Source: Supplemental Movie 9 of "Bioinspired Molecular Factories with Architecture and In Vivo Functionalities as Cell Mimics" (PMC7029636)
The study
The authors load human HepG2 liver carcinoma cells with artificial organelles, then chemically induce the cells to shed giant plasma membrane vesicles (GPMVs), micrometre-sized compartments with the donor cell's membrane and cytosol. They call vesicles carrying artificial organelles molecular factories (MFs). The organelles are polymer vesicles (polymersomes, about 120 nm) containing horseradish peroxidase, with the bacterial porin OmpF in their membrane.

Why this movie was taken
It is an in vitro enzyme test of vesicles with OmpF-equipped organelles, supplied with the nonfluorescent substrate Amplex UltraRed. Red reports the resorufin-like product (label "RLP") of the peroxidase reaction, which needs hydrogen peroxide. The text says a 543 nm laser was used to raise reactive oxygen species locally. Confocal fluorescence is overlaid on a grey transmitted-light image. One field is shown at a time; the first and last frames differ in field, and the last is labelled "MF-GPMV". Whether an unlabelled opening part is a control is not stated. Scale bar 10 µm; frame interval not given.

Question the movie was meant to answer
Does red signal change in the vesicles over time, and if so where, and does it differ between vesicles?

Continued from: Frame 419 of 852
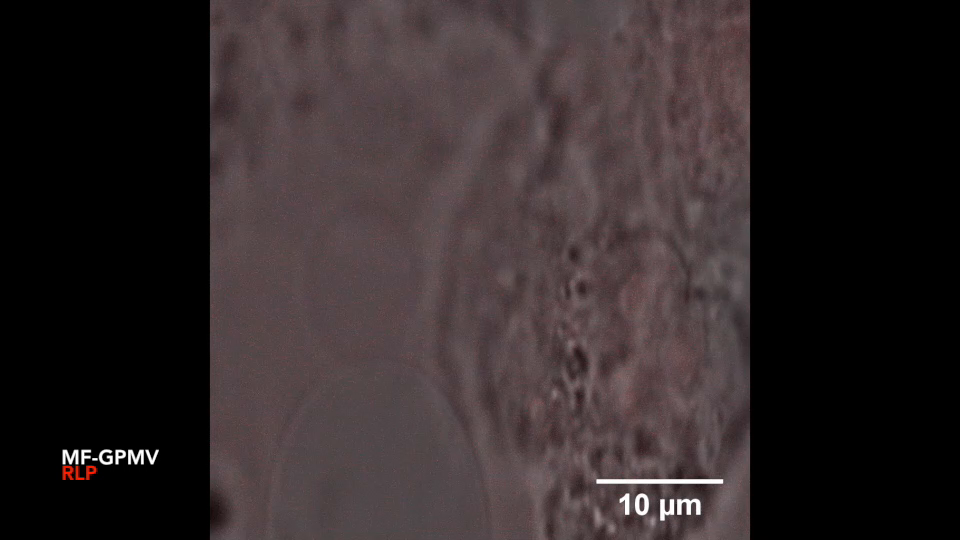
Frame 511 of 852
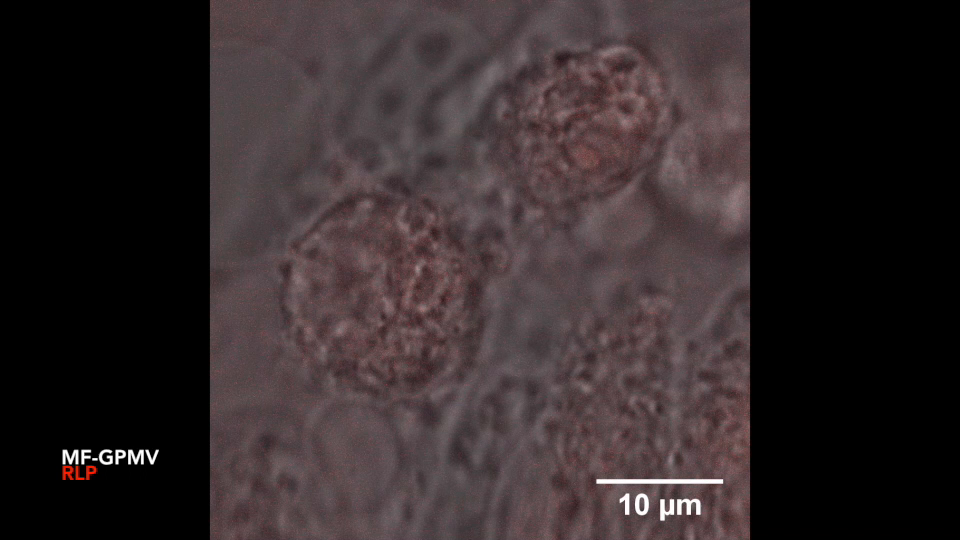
A diffuse area about 8 to 9 µm across, between the 15 µm vesicle and a granular cell, switches on product formation. Its signal climbs in small steps to about two and a half to three times the medium's level, roughly doubling its excess, then holds steady under continued light. A dark spot in the adjacent vesicle keeps the same contrast throughout, so a focus change does not explain the climb. The rise followed by a plateau fits turnover that comes to balance leakage, bleaching or substrate loss. The area lacks a traceable membrane and borders granular material, so it may be a bleb or part of the cell rather than a vesicle; enzyme in organelles or left in the cytosol could make the product.

The large GPMVs again fail to respond. Two vesicles of about 15 and 17 µm keep lumens below the medium, including the one touching the bright area, so product does not visibly cross into it. Their membranes probably still exclude the weakly fluorescent medium, and few active organelles or poor substrate entry remain the likeliest reasons for silence.

The last move centres two rounded bodies of about 16 and 13 µm, granular throughout and moderately bright. They are probably cells rounded up by the vesiculation treatment, not GPMVs. The larger was partly in view before, without a clear rise, so its signal may be product retained from earlier, endogenous enzyme activity, organelles still inside donor cells, or autofluorescence.

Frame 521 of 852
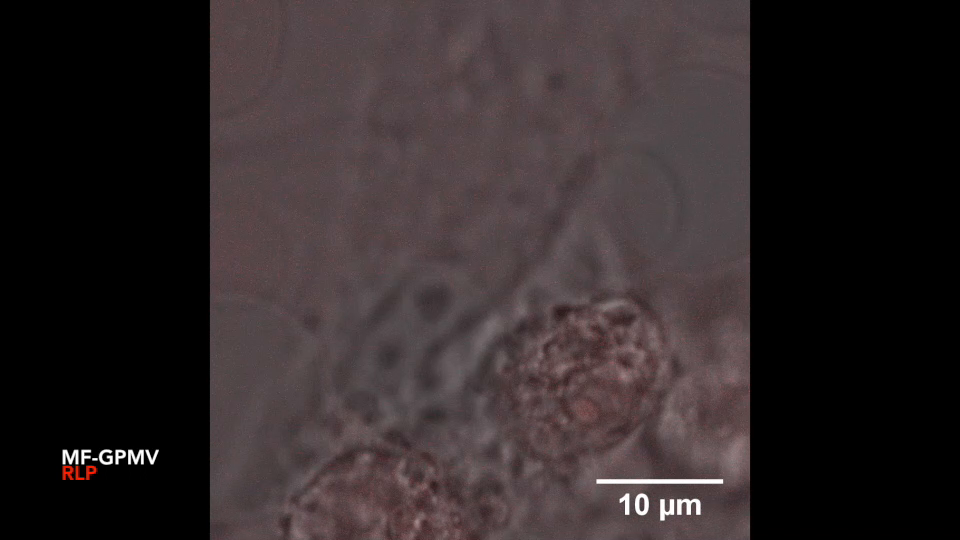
The system shows no new product formation here. The cells and vesicles all travel together by about 20 µm as the stage moves, and the temporary elongation of the granular cells comes from scanning during that move.

The 13 µm rounded cell keeps its red signal, including a compact spot of about 1.5 to 2 µm that holds similar strength throughout. The spot lies in a smoother part of the cytoplasm or over the nucleus, so it could be a nucleolus that has bound dye, an endocytic compartment holding organelles, or an autofluorescent body. Its steadiness gives no evidence of peroxidase turnover, though the interval is short.

The move brings more GPMVs into view. A large one beyond this cell has a lumen below the medium, like the earlier silent vesicles, and a smaller thin outline of roughly 7 µm overlaps its edge. Another, only partly visible at the far side, lies near or slightly above the medium's level. These have probably had little 543 nm exposure, so continued illumination could reveal whether any respond.

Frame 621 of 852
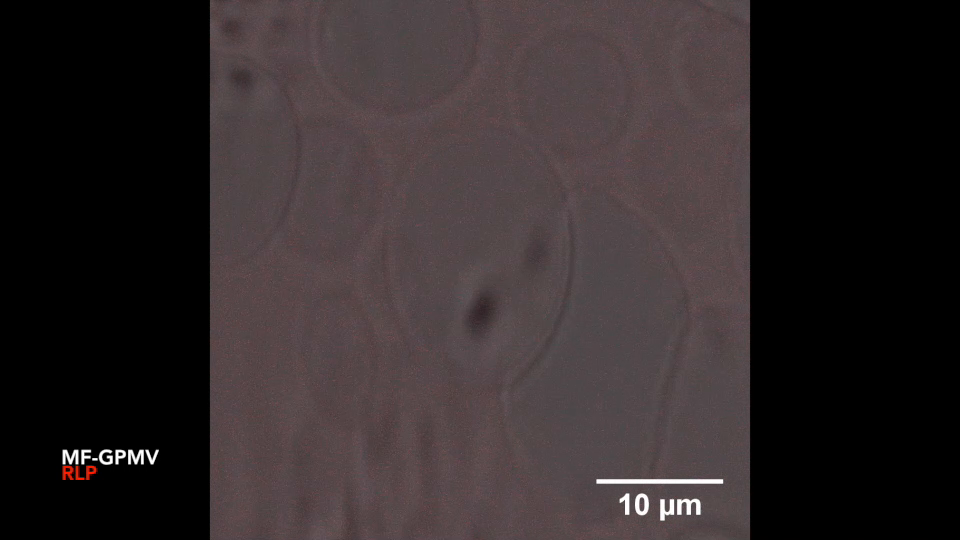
Most vesicles in this newly exposed crowd do not switch on product formation. While the sample rests, GPMVs of about 13 to 14 µm keep lumens below the medium, and those pressed together keep different levels on either side of their borders, so their contents stay separate. One bulges into a softer neighbour, probably because its internal pressure or membrane tension is higher.

Smaller vesicles, such as one of about 9 µm, nearly match the medium without a clear rise. Their membranes may be leakier, or medium above and below them may contribute signal. The two dark bodies of roughly 2 µm overlying or inside one GPMV travel with it but do not redden, so they are not evident sites of turnover.

The partly visible vesicle at the far side, which I judged near or slightly above the medium, does look slightly redder than it before leaving view. It may be a weak producer, but no rise was followed. The final elongation again reflects stage movement.

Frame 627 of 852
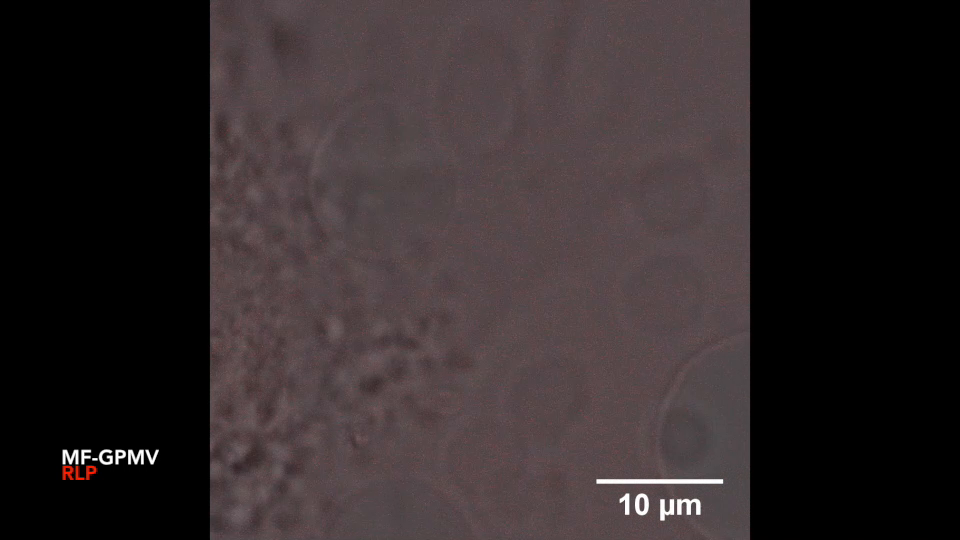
The system shows no new product formation; the stage carries a different group of cells and vesicles into view, so this is a change of sample area rather than a response. The newly exposed granular cell already has faint red speckle on entry, comparable to the medium or slightly above it. That again suggests background product, autofluorescence or earlier activity rather than fresh turnover.

The GPMVs repeat the earlier split. A large one at the far side keeps a lumen well below the medium, and one of about 11 µm against the granular cell is also slightly below it despite that contact, so no transfer of product from the cell is evident. Several thin outlines of roughly 6 µm nearly match the medium, probably leaky or out of focus.

The large vesicle carries a rounded, darker body about 3.5 by 5 µm, which travels with it. It may be an enclosed vesicle or trapped cell material, or may simply overlie the vesicle, but it is not red and so shows no sign of being a reaction site.

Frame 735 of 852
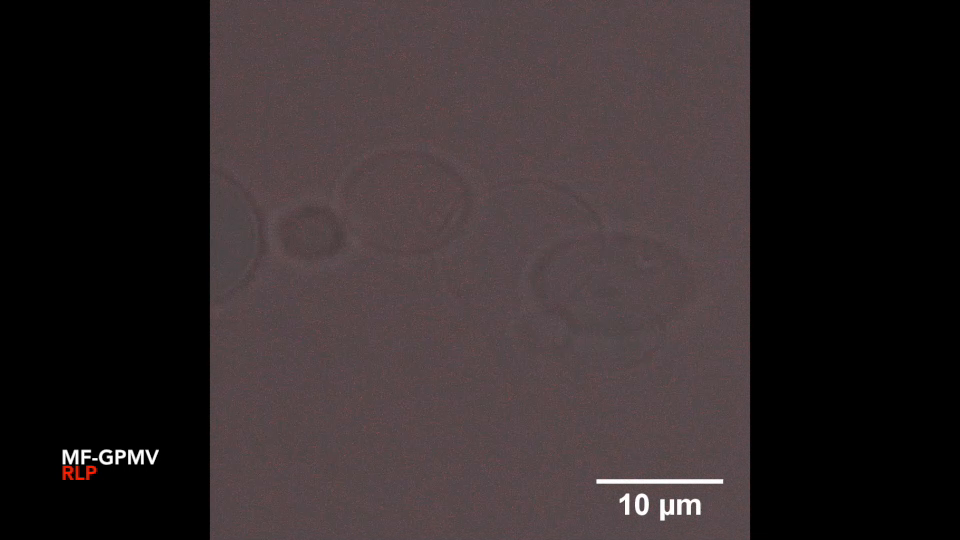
The large GPMV, now seen whole at about 18 µm, makes no detectable product: its lumen stays well below the medium while the sample rests. The rounded body stays against the same side of its membrane without brightening, so it is probably attached inside or overlies it, and again shows no sign of being a reaction site.

The stage then reveals a cluster in which two touching compartments carry product while neighbours of similar size stay below the medium. One of about 7 µm enters slightly above the medium and roughly doubles its excess while the cluster is nearly still, so it probably turns over substrate under this illumination. A second, about 11 µm across and holding a small inner ring, is also above the medium and gains only slightly before leaving view. Both rises are small, and the two compartments partly overlap, so focus or overlap may contribute. The contrast with their neighbours again argues for differences in organelle loading or substrate entry rather than size. No granular cell is visible beside them, so an attached cell is not an obvious source.

In the final group, lumens lie near or below the medium, except for a compact, dark 5 µm body whose density makes its faint signal hard to judge.

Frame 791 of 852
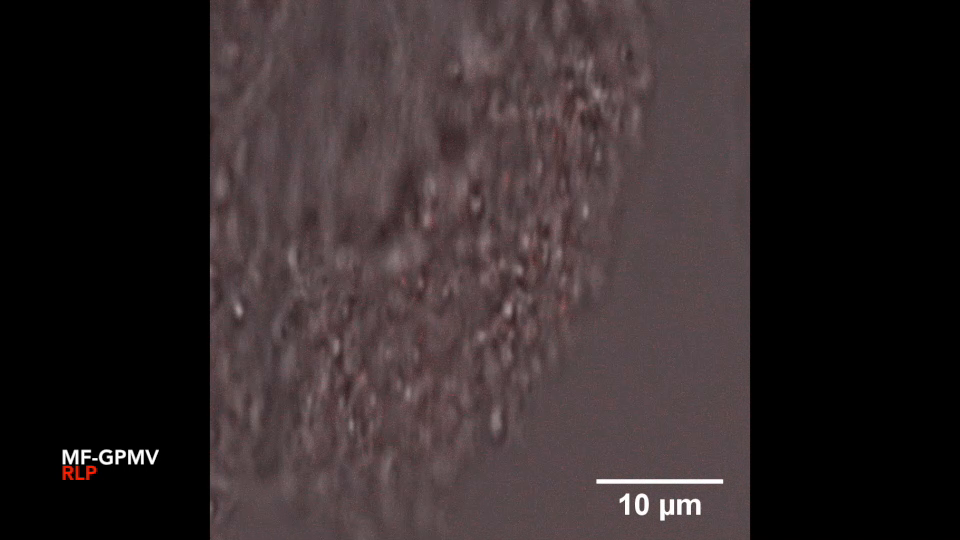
The vesicles in this group stay silent while the sample rests. The GPMV of about 15 to 16 µm keeps a lumen well below the medium, so its membrane probably still excludes the weakly fluorescent surroundings and its peroxidase, if any, makes no detectable product. Its dense 5 µm neighbour remains faintly red without a clear rise, which fits retained signal or autofluorescence better than fresh turnover.

The 10 µm vesicle beside them nearly matches the medium, yet holds a small, thin-walled compartment of about 2 µm that shifts and changes outline near one side. Thermal motion in a fluid lumen, perhaps with a loose tether to the membrane, would explain this, though the compartment could lie just above or below.

The stage then reaches a granular mass over 35 µm wide, probably a clump of donor cells. Its scattered red points are present on entry, so they may be endocytosed organelles, earlier product or autofluorescence, but no rise has been followed.

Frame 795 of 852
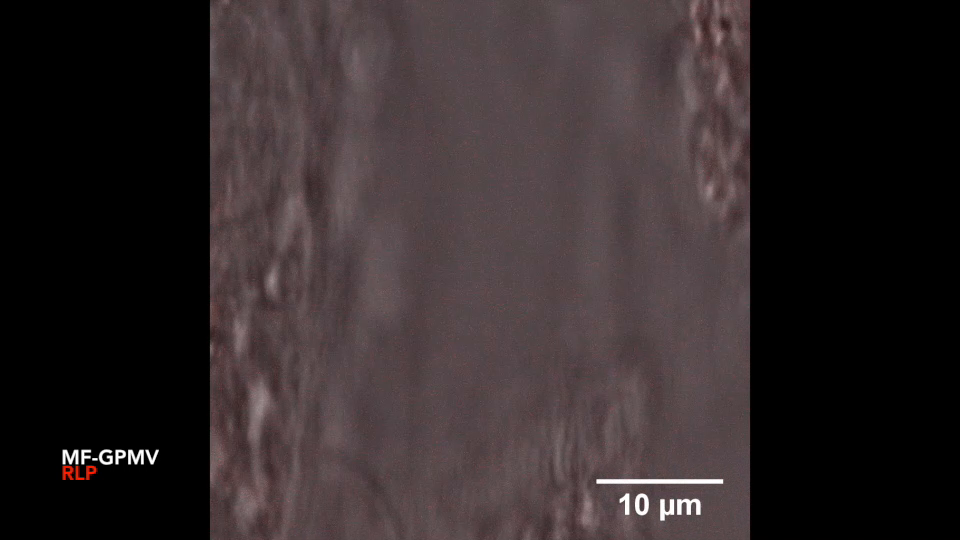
The system shows no new product formation here; the stage has swept the donor-cell clump aside, and the stretched granules come from scanning during that move. The red points of the clump are mostly gone from view because that material has left the field or is smeared by the motion, so their loss is neither leakage nor bleaching.

Granular cell material now borders a gap of mostly bare medium, which stays evenly and weakly fluorescent. Product is therefore not visibly building up outside the cells, although flow and dilution would also hide a slow release. The newly exposed granular cell at the far side is already slightly redder than the medium on entry, which again fits background product, endocytosed organelles or autofluorescence better than turnover started by local light. A faint curved edge beside the granular material may be a GPMV membrane, but its lumen cannot be judged until the sample rests.

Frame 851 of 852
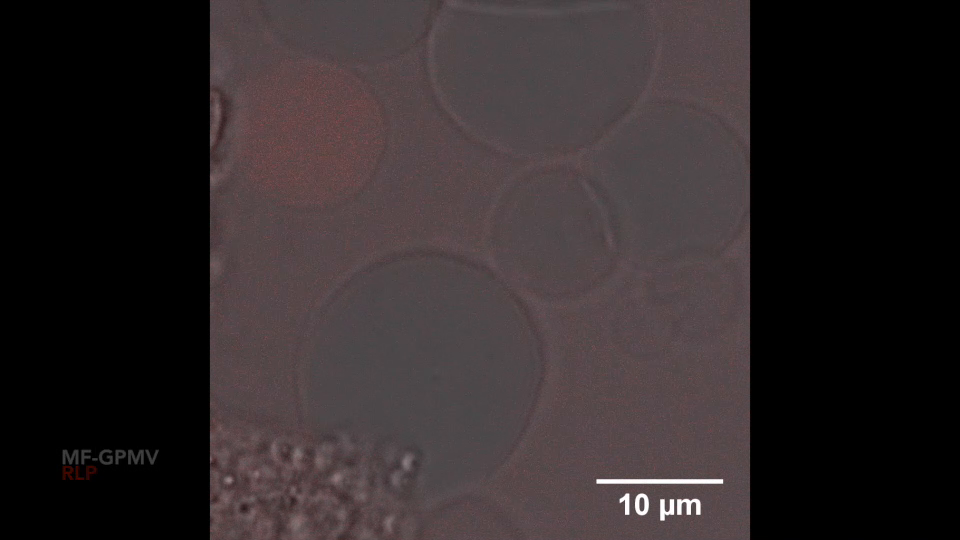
One GPMV of about 11 to 12 µm switches on product formation after coming into view, the cleanest single response so far. Its lumen is just above the medium on entry, then brightens evenly and is still rising at the end while the sample is almost still. This low starting point and gradual filling fit an enzyme inside the vesicle acting on newly supplied peroxide or substrate, with resorufin-like product mixing through the lumen.

The medium and granular cell show no comparable rise. The adjacent vesicle and the roughly 18 µm GPMV stay below the medium, so bulk photo-oxidation or light alone cannot explain the signal. Uneven active-organelle loading or uneven substrate entry remains likely, but the enzyme is not identified. HepG2 cells turn the related dye Amplex Red into resorufin through carboxylesterases without added peroxidase (PMC4708625), and esterase activity has been inferred in GPMVs from another cell type (PMC5751824). No attached cell is visible beside the producer, though a link outside this plane cannot be excluded.

Across the movie, product therefore rises in a minority of vesicles, fills their lumens, and stays largely confined there. The companion movie listed as carrying organelles without OmpF shows vesicles filling in the same way and more strongly, so the rise alone does not show that substrate reached peroxidase through OmpF.

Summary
GPMVs enclose donor-cell membrane and cytosol. By design, substrate and light-supplied peroxide should reach peroxidase through OmpF, and resorufin-like product then fills the lumen. Times are frame numbers only, because the frame interval is unknown and the stage repeatedly moves to new areas.

- Frames 1–97: a small vesicle starts level with the medium, is clearly above it by frame 19 and ends at about twice its level, while large neighbours stay far below.
- Frames 97–149: a patch at a cell margin brightens, though its membrane cannot be traced. By frame 225 it returns weaker, then brightens again.
- Frames 157–237: a vesicle of about 5 µm fills to about twice the medium's level; an 8 µm compartment begins to rise.
- Frames 237–301: three compartments rise in parallel, including one over 12 µm that gains most and then slows. At frame 305 their product is still confined.
- Frames 421–505: a diffuse 8 to 9 µm area beside a granular cell climbs until about frame 451, then holds. Patches in another cell had faded during frames 323–407.
- Frames 505–795: most large GPMVs stay silent; one of two compartments in a cluster rises modestly around frames 697–711.
- Frames 795–851: a GPMV of about 11–12 µm starts just above the medium, fills evenly and is still rising at the end.

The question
Yes, product signal rises over time, but in a minority of vesicles. It fills their lumens fairly evenly and stops at their borders, while adjacent vesicles under the same illumination remain below the medium. The clearest evidence is in frames 19–85, 225–305 and 819–851, supported by 157–229. Size does not determine activity, since producers range from about 5 to over 12 µm.

The movie answers where, when and how vesicles differ, but not the cause. The supplement lists Movie 10 as the same test with organelles lacking OmpF, yet its vesicles fill more strongly: in frames 283–343 two rise to over four times the medium, while this movie's brightest lumens reach under three. Either the files or captions were exchanged, or much of the signal does not need OmpF. Matched acquisition settings are not stated, so absolute brightness should not be compared. Stage moves also prevent reliable rate comparisons.

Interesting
1. Producers may start more permeable. The small vesicle at frame 1 and the last one at frame 821 match or slightly exceed the medium before rising, whereas vesicles well below it stay silent. In other work, some GPMVs admit dextran and others stay dark (PMC5751824). Substrate entry may limit activity, or early product may have raised the starting level. Confidence is moderate, since some matching vesicles also stay silent. Test: add an inert impermeant dye and label the organelles, then relate both to rate.

2. The enzyme may not be in the organelles. HepG2 cells convert Amplex Red through carboxylesterases without added peroxidase (PMC4708625), and green light with existing resorufin can amplify its oxidation (PMC7954804). In earlier HeLa work, peroxidase polymersomes without OmpF stayed inactive (PMC5859287), so filling in Movie 10 is unexpected. Whether either side reaction applies to Amplex UltraRed here is a guess. Test: compare vesicles with no organelles, with and without an esterase inhibitor, in light and dark.

3. Product is confined, but perhaps not permanently. Borders remain sharp at frames 305 and 851. The cell-margin patch, however, lost over half its excess between frames 165 and 225, partly outside the illuminated field, and regained it under light. Leakage is one reading and focus another; confidence is low. Test: hold focus on a filled lumen, stop the 543 nm light, and sample its signal sparsely.

